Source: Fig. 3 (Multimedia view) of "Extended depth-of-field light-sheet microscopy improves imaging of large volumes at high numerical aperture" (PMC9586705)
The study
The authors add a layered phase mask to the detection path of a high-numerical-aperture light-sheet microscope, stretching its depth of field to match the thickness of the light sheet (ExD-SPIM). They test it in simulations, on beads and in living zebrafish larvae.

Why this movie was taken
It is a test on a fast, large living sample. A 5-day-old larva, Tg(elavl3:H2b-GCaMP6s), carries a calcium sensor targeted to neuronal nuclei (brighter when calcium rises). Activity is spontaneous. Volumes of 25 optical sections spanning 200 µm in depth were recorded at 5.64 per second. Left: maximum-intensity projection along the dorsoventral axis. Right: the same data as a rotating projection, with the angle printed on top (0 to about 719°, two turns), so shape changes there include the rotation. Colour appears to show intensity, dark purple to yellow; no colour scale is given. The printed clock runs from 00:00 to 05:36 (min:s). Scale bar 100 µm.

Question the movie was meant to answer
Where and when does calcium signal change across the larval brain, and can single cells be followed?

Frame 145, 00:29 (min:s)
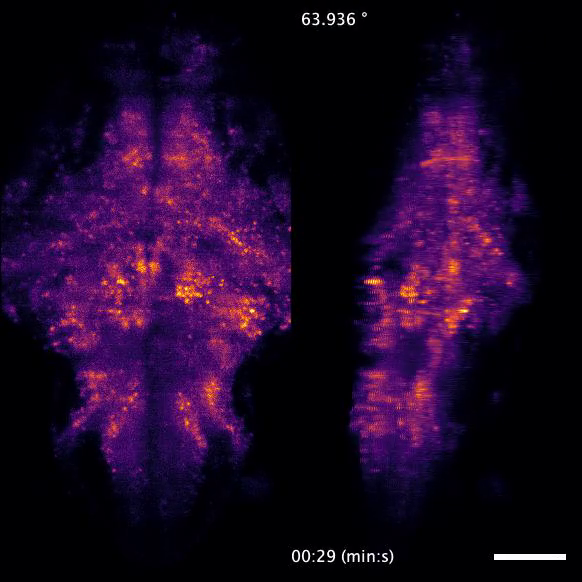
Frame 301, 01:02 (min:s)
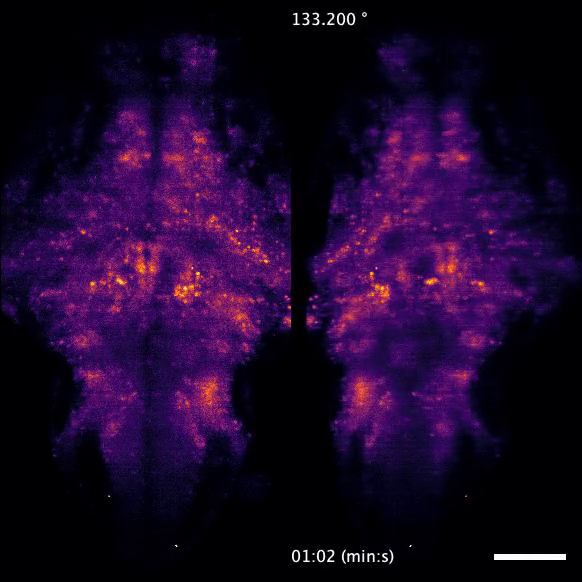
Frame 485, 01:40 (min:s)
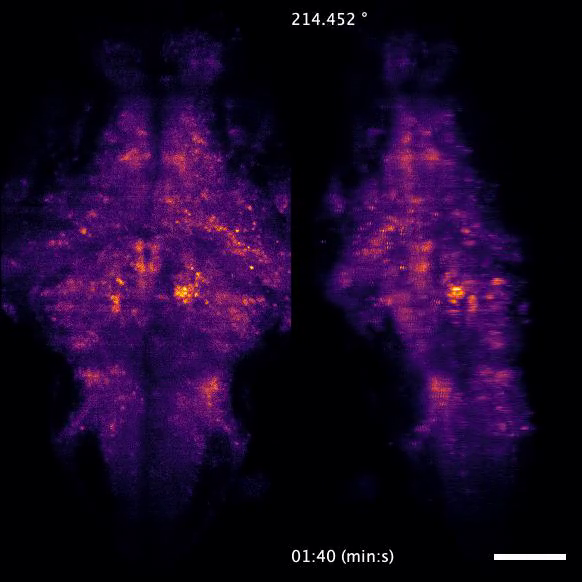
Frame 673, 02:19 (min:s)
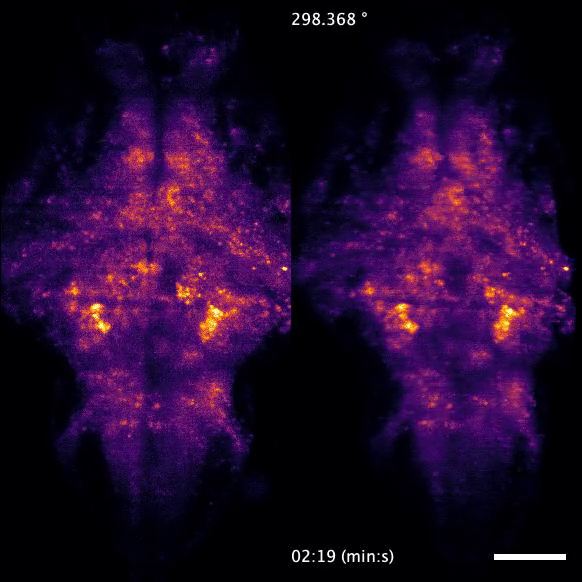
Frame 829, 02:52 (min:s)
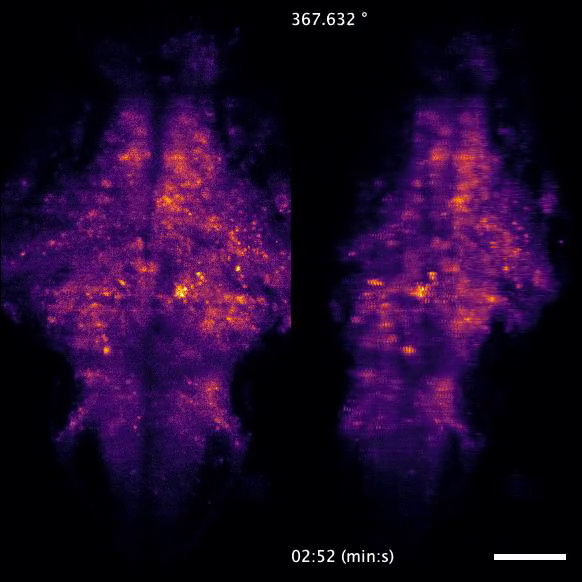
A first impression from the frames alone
One-sided near-midline hindbrain activity matches the direction of small brain displacements. The notes record eight sideways steps (00:23, 02:19, 03:28, 04:02, 04:39, 04:58, 05:05, 05:31). The group opposite the paramedian cluster rises after steps toward the cluster's side, and its mirror group rises after steps away. The rise takes seconds and outlasts the step, so it is hard to explain by displacement alone. At 04:58 and 05:05 the direction reverses within 7 s and the active side reverses with it. In other work an anterior hindbrain circuit is lateralised during turns. That this is the same circuit, and that the steps are attempted turns, is inference. The 04:02 case is confounded by the large movement that follows.

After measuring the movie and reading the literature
One-sided hindbrain activity follows sideways brain jolts
In one zebrafish larva, each of eight clear sideways jolts of the brain was followed over five to eight seconds by stronger activity in a near-midline hindbrain group on the side opposite the jolt, which looks like the known turning circuit although no behaviour was recorded to prove it.

Three things cannot be tested here: whether the jolts are turns, whether the cells are the named turning circuit, and whether activity causes the jolt. There is no tail, eye or nerve recording, no volume data for an atlas, and no second movie.

What can be seen is clear. Tracking the left projection shows a nearly still brain broken by eight abrupt sideways steps of 1.8-5.8 px, about 2.5-8 µm, at the times the first reader listed. After 8 of 8 steps, a group beside the midline just behind the midbrain-hindbrain boundary gains more on the side opposite the shift (7 of 7 without 4:01, which runs into a large movement). The mean effect is 39 display units; 4,000 random-time draws never passed 26 and circular shifts never passed 35. Pixels chosen without the tested step also give 8 of 8. Between 4:57 and 5:04 the shift and the active side both reverse.

This is not tissue sliding under a box. After registration the active side rises 23-86 units; moving the pre-step image predicts 5 or fewer (10 at 4:01). The rise peaks at 5-8 s. Some depth movement is suggested in side views and cannot be corrected.

The laterality is wider than the first reader said: 87 of 576 mirror positions follow all eight steps, this group most strongly. A medial caudal column follows on the same side (8/8), and a patch just rostral is crossed (7/8); tectum and lateral hindbrain do not follow. The nose tilts slightly toward the active side in 7 of 8, two of these barely.

The likeliest reading, about 70%, is attempted turns with a side-matched anterior hindbrain population. Dunn and colleagues reported such activation at spontaneous turns, with same-side caudal and crossed cerebellar tuning; other work ties neighbouring clusters to swimming and gaze. Several results cut against it: the peak is later than their 2 s, activity before the step has the right sign in only 3 of 8, shifts below about 1 px do not follow the rule, and a ninth, ambiguous movement near 4:21 raised both sides. A sensory response to the jolt is the chief rival (15%). The movie clock also disagrees with the stated volume rate, so latencies may be 15% too long.

The source paper's text and Figs 3 and 4 show none of this; its supplement was unavailable. What is new is modest: in one fish, larger brain displacements alone sort one-sided hindbrain activity that is otherwise known.

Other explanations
1. Displacement or focus artefact (about 4%). For: tissue moves, a depth component is suggested in two side views, and axial movement cannot be corrected in projections. Against: shift-only prediction at most 5 units (10 at 4:01) versus active-side rises of 23-86; slow; mirror-reversing; decays while displacement often persists.

2. Sensory response to being displaced, rather than motor (about 15%). For: pre-step sign right in only 3/8; onset at or after the step in 8/8. Against: the step needs a cause, and the active side fits the known turn circuit. Not separable with 0.6 s kept frames and GCaMP6s.

3. Rhombomere 1 heading network (about 6%). For: nearby and swim-driven. Against: its bump is reported stable between swims; here activity returns toward baseline after the measurable steps.

4. Saccade/gaze signal as sole cause (about 5%). For: hindbrain oscillator is gaze-linked and bouts follow ipsiversive saccades. Against: larger caudal than rostral shift in 7/8 suggests body movement. Eyes cannot be scored.

5. Chance (below 1%): no random-time draw or circular shift reached the observed value. Box choice is a mild bias because the boxes were placed after seeing frames; the held-out pixel test still gives 8/8.

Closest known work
Nearest: PMC4841782 (Dunn 2016; passages opened). Same: larval zebrafish, including nuclear GCaMP; ARTR clusters on the turn side activate at spontaneous turns and decay over 5-10 s, with same-side Rh4-6 and reticulospinal-area activity and weak flipped cerebellar laterality. Differs: paralysed fish with motor nerve recordings, many animals. Left as new: only that signed brain displacement in a movie without behaviour sorts the same kind of one-sided activity (8/8 steps, one fish).

PMC5608914 (Wolf 2017; opened): hindbrain oscillator tied to gaze and bout direction; eyes and tail tracked.

PMC10166860 (heading direction circuit; opened): left and right GABAergic clusters in rhombomeres 2-3 correlate with leftward and rightward swims; the rhombomere 1 bump is stable.

PMC12803470 (opened): models ARTR states as turn states; behaviour and ARTR recordings come from separate experiments.

PMC3752323 (abstract only): ventromedial spinal projection neurons and turning; possibly relevant to the medial column.

No paper using signed brain displacement as a readout of turn direction was found; the search is not exhaustive.

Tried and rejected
In-plane displacement: rejected by the shift-only control. Duplicate frames: none at the kept spacing; saturated pixels 0.005%. General brain asymmetry: tectum 4/8, lateral hindbrain 5/8, caudolateral hindbrain 5/8 do not follow; the telencephalon box shows a weak crossed difference, 7/8, mean -5, which I do not interpret. An exclusive group: rejected, 87 of 576 box positions are 8/8 same-side. Pre-step prediction: 3/8, not supported. Extending the rule to small shifts: failed. Depth of the groups from the rotating panel: inconclusive; depth shift at the steps: suggested but noisy. Library registration failed on an argument error and was replaced. Exact label permutation is weak (1/70), so random-time, circular-shift and held-out tests were used.

